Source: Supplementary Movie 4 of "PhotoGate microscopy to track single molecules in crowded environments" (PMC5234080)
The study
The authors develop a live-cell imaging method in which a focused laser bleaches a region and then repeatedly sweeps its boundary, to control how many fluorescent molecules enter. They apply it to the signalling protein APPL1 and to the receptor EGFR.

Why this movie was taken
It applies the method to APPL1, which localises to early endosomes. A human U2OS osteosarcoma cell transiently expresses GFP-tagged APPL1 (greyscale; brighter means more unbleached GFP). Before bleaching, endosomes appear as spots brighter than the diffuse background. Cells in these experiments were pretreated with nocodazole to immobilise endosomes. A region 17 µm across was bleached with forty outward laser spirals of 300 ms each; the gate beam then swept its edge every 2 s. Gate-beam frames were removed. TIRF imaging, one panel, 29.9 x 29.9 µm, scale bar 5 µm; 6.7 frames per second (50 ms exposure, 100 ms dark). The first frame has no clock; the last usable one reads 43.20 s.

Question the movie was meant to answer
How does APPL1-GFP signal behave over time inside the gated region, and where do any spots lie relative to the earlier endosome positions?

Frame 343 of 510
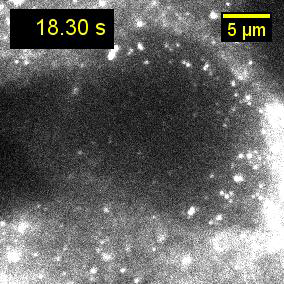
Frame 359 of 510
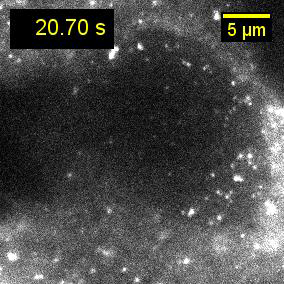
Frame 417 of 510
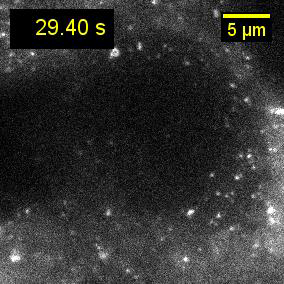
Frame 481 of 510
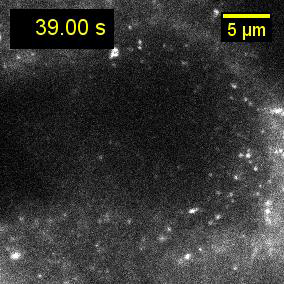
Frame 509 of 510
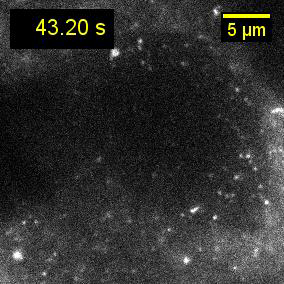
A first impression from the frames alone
The border endosome changes from a tilted rod to a two-lobed and then ring-like body with a darker centre. Seen: it is a compact tilted rod up to about 21.3 s, two lobes by 23.55 s, and at several later times (for example 29.40 and 38.70 s) a rounded body with a dim centre. The notes do not mention this. Inference: two tethered or fusing vesicles, or one enlarged endosome with APPL1 on its limiting membrane, would look like this. In other work early endosomes can grow by homotypic fusion, but fusion is not shown here. Saturation lifting as the field fades, sharpening or compression could also reveal or create the dark centre.

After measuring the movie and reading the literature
A rod-shaped APPL1 body bends into a hook
In one cell, one bright rod about 1.7 micrometres long, marked with the endosome protein APPL1, changed within a few seconds into a hook and then into a rounder, partly closed loop with a dimmer middle and a tail; whether it is one bending body or two touching bodies cannot be told.

What cannot be tested comes first. There is no lumen marker, 25-50 core pixels are clipped during the change, and the opaque clock box hides the body's upper-left corner. Fusion, membrane continuity and mechanism are therefore untested. Everything below concerns one body and one event in one cell.

A bright APPL1-GFP body lies on the upper-left border of the bleached clearing. In early frames with little or no clipping it has one peak and no hole. Just before the change it is a tilted rod about 1.75 µm long. Its upper edge first wobbles between -45° and -10° around the later ring centre, then between 21.3 and 23.55 s sweeps through +10°, +25°, +50°, +65° to +85°. The area it enters had been dark and unclipped, so fading of the display cannot have uncovered it. Top and left stay bright, and the bottom stays open, so the 'two-lobed' stage of the first reader is better called a hook. The gap then fills, leaving a rounder body with a tail.

The dim middle is real but the ring is incomplete. In 14 averaged blocks from frame 398, five of eight walls exceed the centre every time; the right wall does so in only 8. All eight do so together in 5 of 14 blocks with a fixed centre and 11 of 14 with a free one. The eight other bright bodies score 0-2 of 14 on the free test, though dim bodies score up to 10, so that test is useful only for bright ones.

Model fits weigh against a single simple answer. A bent line beats a straight shaft in 7 of 7 intervals and beats a shaft plus round vesicle in 6 of 7. But a shaft plus second short rod is nearly as good, and before the bend a shaft plus vesicle fits best. I put bending of one body or tethered chain at about 50%, and two touching bodies at about 32%.

The single other APPL1 movie shows no such closure (0 of 1), only a cluster that rearranges into an arch. A neighbouring body also separates into two peaks. Both favour multi-part bodies.

The paper calls endosomes relatively immobile and does not report this event. APPL1 endosome contacts and fusions are known, and horseshoe-shaped vesicle aggregates are known in a fungus. What remains new is a single example of rod-to-hook change. I score it as a modest new case of ordinary endosome rearrangement.

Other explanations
1. Two touching bodies: a second, probably elongated, endosome swings or slides alongside the shaft, perhaps from behind the clock (about 32%). For: a check near-tie and the pre-bend fit; occlusion. Against: a round second vesicle fits worse in 6/7 intervals. 
2. One hollow enlarged vesicle or macropinosome turning or entering the evanescent field (about 8%). For: dim middle, wall spacing 0.4-0.5 µm. Against: open hook first, tail persists; shaft plus disc fits worse late. 
3. Curling round an unlabelled organelle (about 5%). No marker. Against the mitochondrial version: APPL1 was not enriched on laser-stressed mitochondria (PMC5847334). 
4. Display, saturation or compression alone (about 3% for the shape change). Against: the entered area was dark and unclipped before (0.29-0.53), and unsaturated early frames lack a hole. These can still alter how deep the dip looks. 
5. Defocus ring (about 2%). Against: eight bright bodies score 0-2/14, and the change is one-sided. 
Membrane fusion could accompany 1 or the chain reading; untested.

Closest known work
Nearest by protein: PMC10397212 (opened, passages): APPL1 and EEA1 endosomes collide, kiss-and-run and fuse in RPE1 cells, nocodazole included. Same: contacts of APPL1 endosomes. Differs: I found no rod-to-hook or ring change in the passages read. 
Nearest by shape: PMC10124863 (opened, passages): Neurospora prevacuolar compartments, vesicle aggregates forming rings or horseshoes that change within seconds. Differs: fungus, late compartment, 1-3 µm. 
PMC5847334 (opened, passages): Rab5 rings on laser-stressed mitochondria; APPL1 not enriched. 
PMC5469940 (opened, passages): myosin VI tethers APPL1 endosomes to cortical actin; no curling. 
PMC2930004 (opened, passages): cites enlarged APPL structures on overexpression. 
PMC5290275, PMC8599493 (search summaries), PMC7616836 (search summary): not opened. 
Left as new: one example of a rod-to-hook change of an APPL1-marked body in a nocodazole-treated human cell.

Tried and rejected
Saturation unveiling a pre-existing ring: rejected. Drift: 0.1-0.2 px in this interval. Frame-wise errors for the dip: replaced by 8-frame blocks because of compression; the right wall then stays non-significant. Fully closed ring as a firm claim: dropped (5/14 fixed centre; body absent from the whole-field ring search at 430-445 and 494-509). One-body bending as a firm claim: narrowed after the near-tie in a check. Patch correlation before and after the bend (0.88) is not lower than many other bodies (0.54-0.94), so it is uninformative. Control spots in a check mostly landed on background and are not used. Total intensity as a fusion test: unusable through clipping.

